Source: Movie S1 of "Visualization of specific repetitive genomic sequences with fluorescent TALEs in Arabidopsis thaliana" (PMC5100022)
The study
The authors make stable transgenic Arabidopsis plants expressing TALEs (engineered DNA-binding proteins, each designed to recognise a chosen sequence) fused to fluorescent proteins, and test their use for imaging repeated genomic sequences in living tissues.

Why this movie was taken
It follows one of these reporters in intact, living root meristem cells, including cells going through mitosis. The plants express TALE_180-GFP, designed to bind the 180 bp centromeric repeat found on all chromosomes, under the RPS5a promoter. The background is apparently wild type (Col-0), though this is not stated for the movie. There is one greyscale panel, in which brighter means more GFP; no cell-wall or other DNA marker is described. Each frame is a maximum intensity projection of a confocal z-stack (for time-lapses generally, 10 to 20 planes, 0.6 to 1.0 µm apart). Frames are 5 min apart; the printed clock (h:min) runs from 00:00 to 01:40. No scale bar is visible in the frames supplied.

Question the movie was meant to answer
How do the number, position and brightness of the TALE_180-GFP signals behave over time in root meristem cells, including those that divide?

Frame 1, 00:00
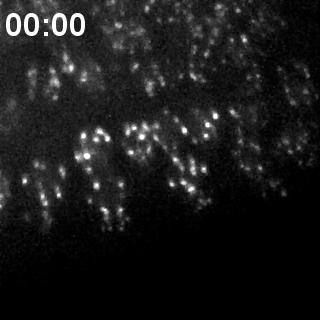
The cells here belong to an intact root meristem, where they grow, copy their DNA and divide. Each diploid Arabidopsis cell carries ten chromosomes, and each centromere is built on long arrays of a 180 bp repeat. TALE_180-GFP reads that sequence directly, so many copies gather on each array and stand out as a focus against unbound protein. The RPS5a promoter keeps the reporter supplied in dividing tissue. Because the protein recognises DNA rather than the kinetochore, the movie tests whether it stays bound while chromosomes condense, separate and decondense, and whether focus number, position and brightness hold steady.

At the start, the reporter is already on its targets: most nuclei appear as clusters of discrete foci over faint haze, probably unbound nucleoplasmic protein. Several clusters form rings or arcs around a dimmer interior, most clearly near the middle of the tissue, as expected for interphase centromeres lying near the nuclear edge, often with a nucleolus inside. Foci differ in brightness, perhaps through array size, clustering, expression or depth. Some nuclei show fewer than ten, since centromeres can associate or overlap in projection. A few foci line up in short rows; these could be metaphase plates or narrow nuclei seen side-on, and only later frames can decide.

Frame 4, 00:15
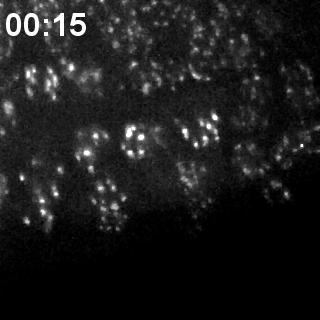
One cell probably enters mitosis here. Below and beside the central ring-shaped nucleus, a nucleus keeps about eight to ten bright, separate foci through 00:10, then by 00:15 shows only a smaller, dimmer, mottled cluster holding less than half its earlier signal, while faint haze roughly doubles around it. This abrupt change suits nuclear envelope breakdown: unbound TALE_180-GFP escapes into the cytoplasm while the spindle gathers the chromosomes. The dimmer foci suggest that some bound protein leaves too, though chromosome movement or a change in depth could contribute. Nearby nuclei hold their foci, so bleaching or general focus drift is unlikely.

In the neighbouring nucleus toward the root surface, foci that bordered a wide dark interior now occupy that interior, perhaps because its nucleolus is disassembling in prophase.

Farther away, two parallel rows keep their spacing while their foci brighten and sharpen, so metaphase or anaphase is unlikely there. Together the rows hold about nine or ten foci and span no more than the central nucleus, so they are probably opposite edges of one interphase nucleus with peripheral centromeres, brightening as it comes into better focus; a pair of sister nuclei is less likely.

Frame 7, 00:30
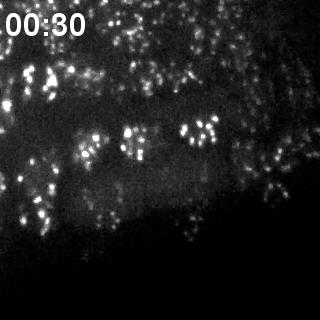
Two neighbouring cells pass through mitosis about five minutes apart. In the cell first suspected of nuclear envelope breakdown, the mottled cluster narrows into a faint bar by 00:20, probably a metaphase plate. By 00:25 it has become two parallel bars, the separating sister centromeres of anaphase, and by 00:30 only faint traces remain. The neighbour suspected of prophase loses its bright foci by 00:20, forms a bar by 00:25 and shows two separated bands at 00:30. Both sets move apart along the cell file, as in a division that lengthens it.

Sister chromatids therefore separate roughly ten minutes after foci collapse. Some TALE_180-GFP stays on or near centromeres, but much weaker, while haze fills the cells. Probably most protein dissociates, perhaps because condensed or kinetochore-covered repeats are less accessible, and disperses without an envelope. Interphase neighbours keep bright foci, arguing against bleaching; their general sharpening at 00:30 may partly reflect focus. Small foci just below the second cell persist throughout, so they probably belong to another nucleus.

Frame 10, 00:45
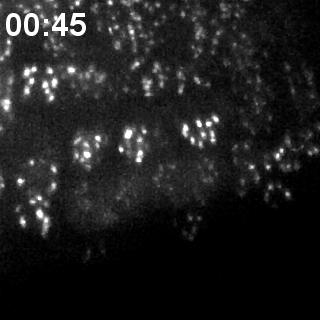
The first dividing cell is rebuilding two daughter nuclei, and TALE_180-GFP is returning to their centromeres. The faint anaphase traces give way to specks by 00:40, and by 00:45 two separate clusters of small foci lie along the file, about 20 minutes after sister separation was first seen. Probably new envelopes allow re-import while decondensing repeats become accessible again. Recovery is only partial, as these foci remain much dimmer than those of interphase neighbours.

The second cell lags, as expected from its later anaphase: its bands fade by 00:35, leaving haze and only faint, uncertain specks by 00:45.

The small nucleus just below it, earlier noted for its persistent foci, keeps a few until 00:40 and loses them by 00:45, when a local patch of haze appears. This may be another nuclear envelope breakdown, though movement out of the imaged depth is possible.

The ring-shaped central nucleus barely changes, so interphase binding and centromere positions are stable over minutes.

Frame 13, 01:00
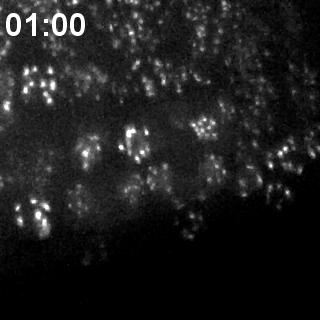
A third cell is probably entering mitosis. Its nucleus, along the file from the central ring-shaped one, holds about ten bright, spread foci until 00:55. By 01:00 about ten are still countable, but they are smaller, dimmer and packed into a cluster roughly two thirds as wide, and the nucleus has lost about a third of its focal signal. This resembles the start of the collapse seen at 00:15 and fits nuclear envelope breakdown, with TALE_180-GFP partly released as the spindle gathers the chromosomes. The unchanged count matches the diploid set of ten centromeres, so sister centromeres have not visibly resolved. A large ring-like nucleus at the other end of the tissue loses most of its foci between 00:50 and 00:55 and nearly all by 01:00, perhaps also entering mitosis, though a depth change is possible.

Meanwhile both earlier divisions recover. The first cell's daughters brighten steadily, and the second's form two distinct clusters by 00:55, about 25 minutes after separation was clear. Bright foci thus collapse within a frame or two, while rebinding builds over several. The suspected breakdown at 00:45 has produced no clear plate, so it remains unconfirmed.

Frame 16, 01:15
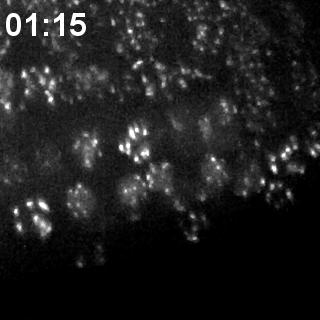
The third cell has gone from collapse to a probable metaphase plate, supporting the mitotic entry suspected at 01:00. Its compact foci merge into a narrow, dim cluster by 01:05 and a thin bar across the file by 01:10. At 01:15 the bar is fainter but in the same place, without splitting, so its chromosomes stay at the plate for at least ten minutes, longer than in the first cell. A faint oblique patch toward the central nucleus, just visible at 01:05, becomes clearer by 01:10. It strengthens while the plate stays whole and unmoved, so it probably belongs to another cell rather than being a separated sister set.

The daughters of the two earlier divisions look increasingly nuclear, with small foci on a rounded haze, clearest in the second pair. Re-import is probably restoring a nucleoplasmic pool before centromeric arrays refill, since foci remain dimmer than in interphase neighbours.

In the central nucleus, a bright clump resolves into several foci, suggesting that associated centromeres shift slightly, or the nucleus turns, while TALE_180-GFP stays bound.

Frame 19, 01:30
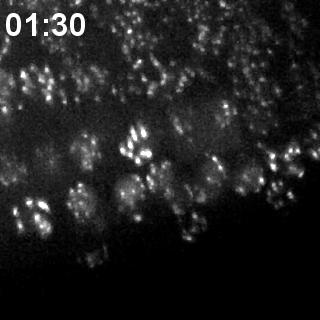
The third cell enters anaphase. Its plate, still single at 01:15, is replaced at 01:20 by two thin, dim bands lying on either side of its former place: one toward the central nucleus, the other toward the nucleus farther along the file. By 01:25 they are about a third farther apart, so the sister centromeres are moving to opposite ends of the cell, and both bands fade as in the first cell. Separation thus comes about 20 minutes after the foci collapsed, against ten in the first two divisions, mostly because the plate lasted longer. The oblique patch beside the first band sharpens into a narrow bar. It was there before the plate split, so it is probably another cell's chromosomes or nucleus at a different depth, which the arriving sister set overlaps.

At the other end of the tissue, two faint, rounded patches become brighter and speckled. They are probably daughters of the ring-like nucleus that lost its foci by 00:55, which would support mitosis there; the roughly 35-minute delay resembles the first cell's recovery.

The earlier daughters gain sharper foci but keep their haze, consistent with gradual rebinding from the re-imported pool. The central nucleus stays bright while its foci rearrange slightly, so interphase binding tolerates centromere movement.

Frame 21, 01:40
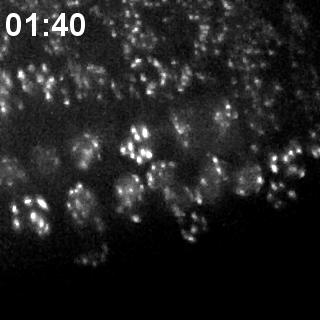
The third cell's two sister sets have reached opposite ends of the cell, and recovery is just starting. Set against the nucleus farther along the file, one side gains small foci by 01:35; on the other side the fading band leaves only a few specks beside the oblique bar, with haze still between the two ends. Overlap in projection hides how much signal belongs to each daughter. The oblique bar itself broadens into a small cluster by 01:35 and an elongated group of foci by 01:40, either as another chromosome set recovering after mitosis or as a nucleus coming into the imaged depth.

The earlier daughters keep a rounded nuclear haze, and some show foci around their edges, as expected if centromeres are settling into interphase positions. They still lack the contrast of bright interphase nuclei over an hour after separation, so re-import outpaces full rebinding. Of the suspected daughters at the other end, one now shows several small foci while its partner remains mostly diffuse.

The central nucleus stays bright, and one elongated focus resolves into two, probably through small movements. Overall, TALE_180-GFP marks interphase centromeres stably, weakens sharply in mitosis and returns gradually, making it a poorer tracker during division itself.

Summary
TALE_180-GFP binds the 180 bp repeat at each centromere, so interphase centromeres show as bright foci within root meristem nuclei. These foci persist for minutes to the whole movie; the central nucleus kept them throughout while they shifted slightly. Mitosis changes this. The first dividing cell lost its bright foci by 00:15, formed a faint probable metaphase plate at 00:20 and separated two sister bands at 00:25. Its neighbour followed about five minutes later, with separated bands at 00:30. Haze spread through both cells, probably because envelope breakdown let unbound or released reporter disperse. Dim daughter foci appeared from 00:40 in the first pair and were distinct by 00:55 in the second. Rounded nuclear haze then strengthened, consistent with re-import, but daughter foci remained weaker than those of bright interphase nuclei at 01:40. A third cell packed its ten or so foci together at 01:00, held a plate from about 01:05 to 01:15 and separated two sister bands at 01:20, which moved farther apart by 01:25. A further nucleus lost its foci by 00:55 and was probably replaced by two daughters, one still mostly diffuse at the end.

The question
The movie answers partly. Interphase nuclei keep bright foci, often around ten or fewer, with small rearrangements (central nucleus, 00:00 to 01:40); ten is also the most that a CENH3-GFP centromere marker shows in young dividing Arabidopsis tissue (PMC4700667). In dividing cells, foci dim within one or two frames and merge into a plate, so individual centromeres cannot be counted; weak signal still follows sister separation (00:25 to 00:30 and 01:20 to 01:25). Foci return in daughters slowly and incompletely (00:40 to 01:40). Exact numbers and intensities are not settled, because projections overlap foci, the brightest foci are clipped, five-minute sampling misses steps, and only three divisions were followed through separation.

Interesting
1. Daughter nuclei regain haze before strong foci, although reporter is available. Repeats may stay poorly accessible after mitosis, or G1 nuclei may carry fewer sites than replicated G2 nuclei. The pattern is fairly sure, its cause is not. Photobleaching recovery in staged nuclei, with a replication marker and a second centromere label such as CENH3, would separate these.

2. Two neighbouring cells divided about five minutes apart. They may be recent sisters still sharing cell-cycle timing, or this may be chance. Confidence is low from one pair. Longer lineage tracking of many cell pairs would test it.

3. The third cell lost about a third of its focal signal at 01:00 while ten or so foci were still countable, then took about 20 minutes from collapse to separation, against ten in the other two. Binding may therefore weaken before the plate forms, and its plate may have waited longer for full attachment. The timing difference is fairly sure, its cause unknown from one cell. Faster three-dimensional imaging with CENH3 and a microtubule marker could time envelope breakdown, attachment and anaphase; an unrelated nuclear fluorescent protein would show whether dispersal alone explains the haze.

